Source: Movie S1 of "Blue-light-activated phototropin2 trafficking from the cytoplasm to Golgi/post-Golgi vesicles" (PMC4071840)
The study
The authors express Arabidopsis phototropin2 (phot2), a UVA/blue light receptor kinase, fused to GFP transiently in Nicotiana benthamiana leaves, and use confocal imaging, compartment markers, inhibitors and western blots to study where the receptor is located in darkness and in blue light.

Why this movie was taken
It is part of the basic description of phot2-GFP in living leaf epidermal cells during blue irradiation. The single greyscale channel should be GFP fluorescence, brighter where there is more phot2-GFP. In the paper's methods, leaves are dark-adapted, the first scan is the 0 min reading, and blue laser light (about 480 nm) both excites GFP and acts as the stimulus; we assume this applies here. The promoter (35S or native phot2) is not stated for this movie. One panel, 30 frames, two z-scans per minute for 15 min in total, scanned at 1 µm thickness; whether frames are projections or single planes is not stated. No clock is printed. Scale bar 20 µm.

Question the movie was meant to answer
Does the distribution of phot2-GFP within the cell change during blue light exposure, and if so, how and when?

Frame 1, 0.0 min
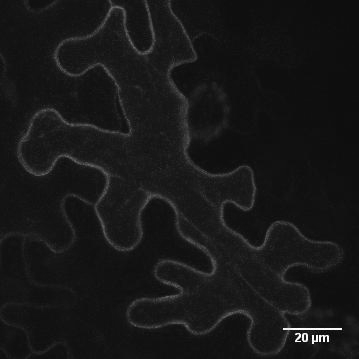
The large lobed cell is a pavement cell of the leaf epidermis, interlocked with its neighbours and making phot2-GFP after transient transformation. Other cells are fainter or dark, as expected when cells express the construct to different degrees. Phot2 carries two flavin-binding LOV domains and a kinase domain. Blue light drives a flavin–cysteine bond that relieves inhibition of the kinase, and the receptor phosphorylates itself and signals, for example in chloroplast avoidance. It has no membrane-spanning segment, yet it is known to associate with the cytoplasmic face of the plasma membrane, and in Arabidopsis some of it moves to the Golgi in blue light (PMC5014152). Here the scanning laser is also the stimulus, so the movie asks whether the receptor leaves its starting place.

At this first scan, presumably close to the dark state, most phot2-GFP lies at the cell periphery, tracing a thin, continuous and fairly even line around every lobe. That fits the plasma membrane, although the vacuole squeezes the cytoplasm so thin that the two are hard to separate. The weak interior haze may be membrane grazed by the optical section or a cytoplasmic pool, and the few fine lines, including one between the bases of two lobes, are probably cytoplasmic strands or membrane folds. Bright puncta are not evident in this cell, giving a clear baseline for any relocation. Two dim neighbours each hold one faint, blurred spot, so a little receptor may already mark some compartment before the response.

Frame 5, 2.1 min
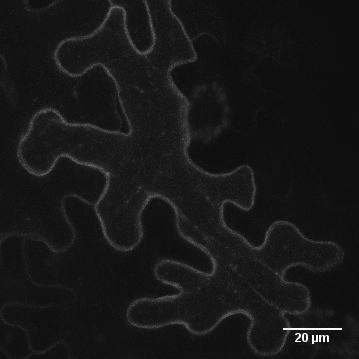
Phot2-GFP is beginning to gather in small spots inside the cell, while most of it stays at the periphery. Over the first minute the receptor's distribution hardly differs from the start. By about 1.6 min a few faint dots show, and by 2.1 min more are scattered through the cell body, some along the fine lines and a small group near the base of a lobe. The line around the lobes remains continuous with no clear loss, so only a small fraction of the receptor need have moved.

In phototropins generally, the LOV domains respond to light within seconds, so this lag suggests a slower step after photoactivation, perhaps autophosphorylation followed by recruitment to membranes. The dots could be Golgi, endosomes or clusters in grazed plasma membrane; without a marker I cannot choose. Organelles drifting into the thin section could add some, so the trend needs to persist. The fine lines shift slightly between scans, which fits mobile cytoplasmic strands better than fixed folds.

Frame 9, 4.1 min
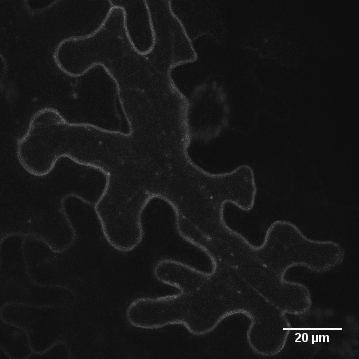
Phot2-GFP continues to concentrate into discrete spots, so the trend that began near 2 min has persisted and looks like a sustained response to blue light. By 4.1 min the puncta are sharper and somewhat more numerous, especially in the narrow lower part of the cell, while the peripheral line stays continuous with no obvious loss of receptor.

Some spots already behave as moving compartments. One in the narrow part follows a fine line from the base of a lobe toward the cell middle, covering about 4 µm between 2.6 and 4.1 min in small steps of similar direction. That is what an organelle carried along a cytoplasmic strand would do, and it argues against a fixed membrane cluster there. A spot in the side arm also travels about 3 µm while it brightens, which fits a compartment gaining receptor as it moves. Others strengthen within about 1–1.5 µm of one site, one near a short-lobe base and one lower in the cell, so tethered organelles or plasma-membrane clusters remain possible for those. Golgi in this tissue alternate directed runs with pauses (PMC13680970), so one kind of organelle could show both behaviours.

The long diagonal line holds its position, so my earlier preference for a mobile strand over a fixed fold is weaker there.

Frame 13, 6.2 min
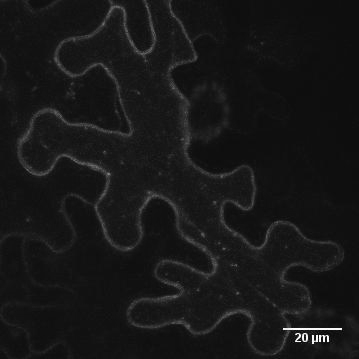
Phot2-GFP in puncta persists and increases modestly, and some puncta are now convincingly mobile compartments. They are most evident in the narrow lower part of the cell, clearest at about 5.7 min, with others in the side arm. The peripheral line remains continuous, so the visible shift still involves a small share of the receptor.

The spot running along the fine line in the narrow part speeds up, advancing about 3 µm by 4.7 min and 4 µm more by 5.2, toward the cell middle. It first looks elongated and then resolves into two spots about 2 µm apart, so two organelles probably travelled together. Such directed travel suits Golgi or endosomes moved along an actin-containing strand.

The side-arm spot drifts back about 2 µm by 5.2 min, then appears to jump about 4 µm by 5.7 min, if it is the same spot. Other spots barely move, so tethered organelles or membrane clusters remain possible.

The fine lines across the head of the same arm fade by 5.2 min and spots appear nearby, which fits rearranging strands better than fixed folds. The diagonal line keeps its course but looks fainter and more beaded, perhaps with puncta lying along it.

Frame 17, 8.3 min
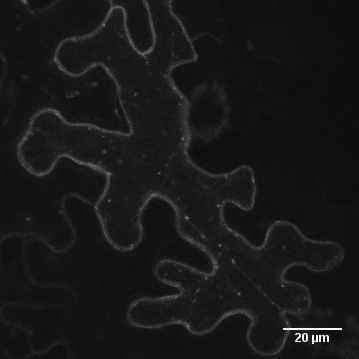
Phot2-GFP continues to build up in puncta, and some of these now look long-lived. By 8.3 min more spots are distinct in the middle of the cell and its short lobes, beyond the narrow lower part, while the peripheral line persists with no obvious loss.

One short-lobe spot is not evident at 6.7 min, faint at 7.2 and clear at 7.8–8.3 at nearly the same site. The side-arm spot stays within about half a micrometre throughout. Its earlier "jump" is therefore weaker evidence for streaming: the organelle may have paused, or I may have linked two different spots. By contrast, a spot in the head of that arm is clear at 6.7 min and gone at 7.2, so it dispersed or left the section.

This mix would fit Golgi or endosomes that alternately move and tether, but also mobile organelles alongside static plasma-membrane clusters. The diagonal line is again traceable with beads along it, so its earlier fading was not a lasting loss.

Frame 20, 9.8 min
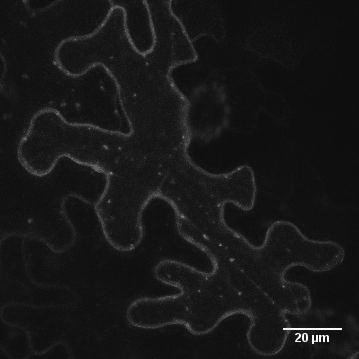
Phot2-GFP puncta are brightening modestly, and the side arm now gives better evidence that some sit on mobile organelles. Two spots there are about 4–5 µm apart at 8.8 min, lie close together at 9.3 and form one bright, elongated spot at 9.8. The simplest reading is small organelles carried together in the cytoplasm, although with 30 s between scans I cannot be sure these are the same spots. Whether they fused or just lie too close to resolve is also unclear.

Other puncta, including those in the short lobe and cell middle, hold position throughout, so tethered organelles or membrane clusters remain possible.

In the narrow part, brighter puncta line up along the diagonal line, and another fine line now runs inward from a nearby lobe base. Both fit cytoplasmic strands, which in plant cells usually contain actin along which Golgi and endosomes move, but movement along them is not clear here.

The continuous peripheral line shows that most of the receptor still stays at the cell edge.

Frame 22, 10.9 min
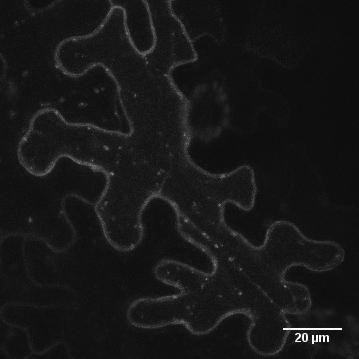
Phot2-GFP puncta keep accumulating while they rearrange: distinct spots become more numerous, and together they carry about a fifth more signal than a minute earlier, so there is no sign yet of a plateau. The pair that came together in the side arm stays together: it looks irregular at 10.3 min, partly from scan jitter, and compact at 10.9. Joint tethering or fusion would both fit.

The short-lobe spot, static until now, shifts about 1.5 µm toward the cell edge and becomes more diffuse by 10.9 min. This weakens a fixed membrane cluster there and favours an organelle that pauses and then moves. A small group brightens beside the fine line at the lobe base, and another appears further into the narrow part. Either could be organelles arriving, gaining receptor or entering the section.

The dimmer neighbour enclosed by two lobes also contains puncta, some shifting by 1–2 µm, so they are probably not peculiar to the brightest cell. Most receptor still lines the periphery.

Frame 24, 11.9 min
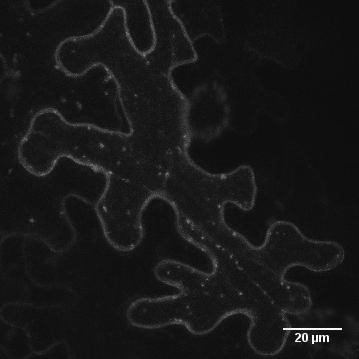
Phot2-GFP puncta are still becoming more evident, most clearly in the narrow part of the cell. From 11.4 min they form a longer row along the upper diagonal line, which looks more beaded than continuous, while its lower part stays traceable. This fits organelles distributed along a cytoplasmic strand, though I cannot tell whether they are travelling along it or gaining receptor.

By 11.9 min a faint line stretches again between the bases of two lobes, with elongated spots beside it. It follows the course of a line present during the first minute that had faded by about 2 min. A strand re-forming on the same route, or moving in and out of the thin section, would explain its return, and the spots may be elongated by movement during the scan.

The side-arm pair remains together while drifting about 2 µm, so shared transport or fusion is still plausible. The short-lobe spot near the cell edge is compact again, so its diffuse phase was not dispersal of the receptor. The peripheral line remains continuous, with most of the receptor still there.

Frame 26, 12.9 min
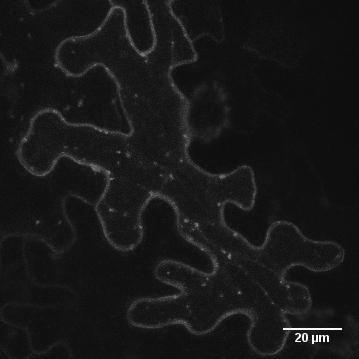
Phot2-GFP puncta are mainly redistributing, with no clear net increase over this minute, and mobile compartments look more likely for several of them. The merged side-arm spot is compact and nearly still at 12.4 min, but gone from that site by 12.9. A spot about 6 µm nearer the cell middle could be the same organelle after a fast run, although loss from the section plus another arrival would look alike. The short-lobe spot turns diffuse at 12.4 min and is compact again at 12.9, about 2 µm farther from the cell edge. Stop-and-go movement of this kind fits Golgi or endosomes.

In the narrow part, the beaded row gives way to a few brighter groups while the lower line remains, so organelles are probably bunching or moving rather than fixed along a strand. The line between lobe bases is barely traceable after 11.9 min, suggesting a transient strand. Some puncta still hold position, and the peripheral line remains continuous, retaining most of the receptor.

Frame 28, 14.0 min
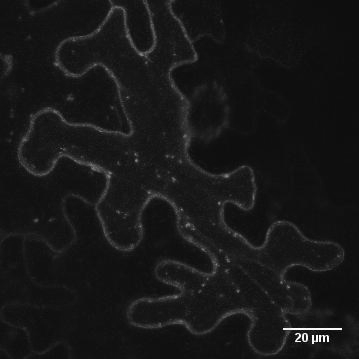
Phot2-GFP puncta keep rearranging without a clear net increase, and their behaviour looks more like moving, interacting compartments than fixed membrane clusters. Where the side arm joins the cell middle, two spots at 12.9 min give way to one bright elongated spot at 13.4, then two about 2 µm apart at 14.0. If these are the same organelles, they met without fusing, so the earlier side-arm merger need not have been fusion either.

In the short lobe, a spot moves about 2 µm inward by 13.4 min, then slows, closing on a neighbour until they form a small irregular group. The cluster at the upper end of the narrow part opens into a loose ring of small spots, then tightens again, probably as several organelles shuffle together. This would suit Golgi or endosomes, but motion alone cannot distinguish them.

A few puncta still hold position, and the diagonal line's lower part remains. The continuous peripheral line shows that most of the receptor stays there.

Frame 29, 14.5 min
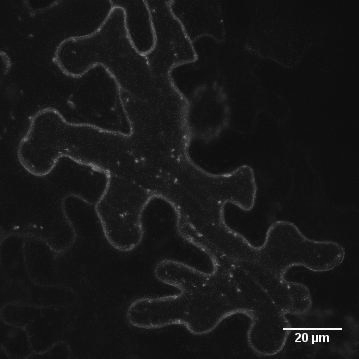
Phot2-GFP puncta are still moving as the movie ends, with no clear net increase. The cluster at the upper end of the narrow part stretches along the cell's long axis: its leading spot shifts about 3 µm and the others elongate, as expected if organelles are pulled along a strand. The pair near the cell middle swings round but stays about 2 µm apart, while the short-lobe group tightens. Small spots now form a row from one lobe base toward the next, on the route of the line seen in the first minute and again at 11.9 min. A strand probably re-forms there or persists just outside the section, and spots lying along it would fit organelles using it as a track. A few spots barely move.

Over about 14 min of blue light, a small share of phot2 became punctate after roughly 1.5–2 min, while most stayed at the periphery. Many puncta are probably mobile organelles, with Golgi plausible from work in Arabidopsis, but identifying them needs a marker, and showing that light causes the change needs a dark control.

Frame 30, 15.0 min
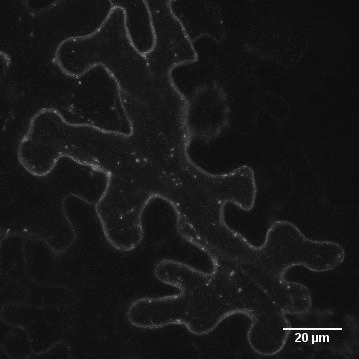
Phot2-GFP puncta are still exchanging places in this final scan, again without a clear net increase. The short-lobe group that had tightened opens again: one compact spot stays within about 1 µm, while an elongated one now lies about 3.5 µm away. Its members were therefore probably separate organelles gathered briefly, not fused. The row leading from the neighbouring lobe base is no longer evident, which again suggests a short-lived strand, or one slipping out of the section. The cluster in the narrow part loses some members while two bright spots nearly hold position, and the pair near the cell middle also stays put.

In a dim neighbour, two spots appear to shift about 3 µm in the same direction with their spacing nearly kept, as expected for organelles carried along together. Such mobility fits Golgi or endosomes without identifying them. The peripheral line remains continuous, so most phot2 ends the exposure where it began.

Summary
Phot2 is a soluble blue-light receptor kinase known to associate with the plasma membrane. Its LOV domains sense light and release the kinase, which phosphorylates the receptor itself. At 0 min, phot2-GFP forms an even line around the pavement cell, with only a weak interior haze. Faint puncta appear at about 1.6–2.1 min and become sharper and more numerous by 4–6 min. They spread to the cell middle and short lobes by about 8 min, keep gaining signal until about 12 min, then mainly rearrange until 15 min. From 2.6 to 5.2 min one runs about 11 µm along a fine line, probably a cytoplasmic strand, and resolves into two; later some meet and separate, and others stay put. The lag after light onset suggests a step slower than photoactivation, probably recruitment to small organelles, although part of it may be the time spots need to stand out from the haze. Golgi is plausible from Arabidopsis work (PMC5014152), and endosomes are an alternative. Most receptor remains at the periphery throughout.

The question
The movie answers this partly. The distribution does change: in the bright cell, punctate signal is flat until 1.6 min, rises from 2.1 min, reaches about five times its starting level by 11.9 min and then levels off. Even then the puncta hold only about 1–2% of the fluorescence in this section, as a rough estimate. The peripheral signal does not fall measurably. The interior haze falls by about 8%, which could be bleaching or an interior pool feeding the puncta. The cell outline and line width hardly change, so a large focus shift is unlikely to explain the trend. The movie does not show that blue light is the cause, since there is no dark or light-insensitive control and scanning and stimulation are the same event. It cannot identify the compartments, or tell whether receptor comes from the plasma membrane, cytoplasm or new synthesis.

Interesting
First, the peripheral line becomes patchier. Its brightest points rise from about 1.9 to 2.3 times the typical value, with a persistent thickening along the lower edge of the side arm near its base. Phot2 may cluster in the membrane, or organelles may gather beside it. I am fairly sure of the pattern and unsure of its cause; plasmolysis or TIRF with a membrane marker would help.

Second, puncta differ in mobility. One in the lower part of the cell stays within about 1.5 µm from 2.6 to 15.0 min while brightening about threefold. One in a dim neighbour brightens about fourfold near one site from 2 to 12 min, then shifts about 2 µm by 12.4. Static and mobile puncta may therefore be one kind of organelle, tethered for different times, rather than separate compartments. I am moderately sure, because 30 s gaps hide replacements. Faster imaging with Golgi and endosome markers, with and without latrunculin, would test it.

Third, dimmer neighbours also gain puncta, and two show a faint spot at the first scan near where brighter ones later appear. High expression is probably not required, and receptor may load onto compartments that already exist. I am fairly sure of the brightening, less sure of the starting spots. Relating puncta to expression across cells, using the native promoter and a LOV-dead receptor, would test this.

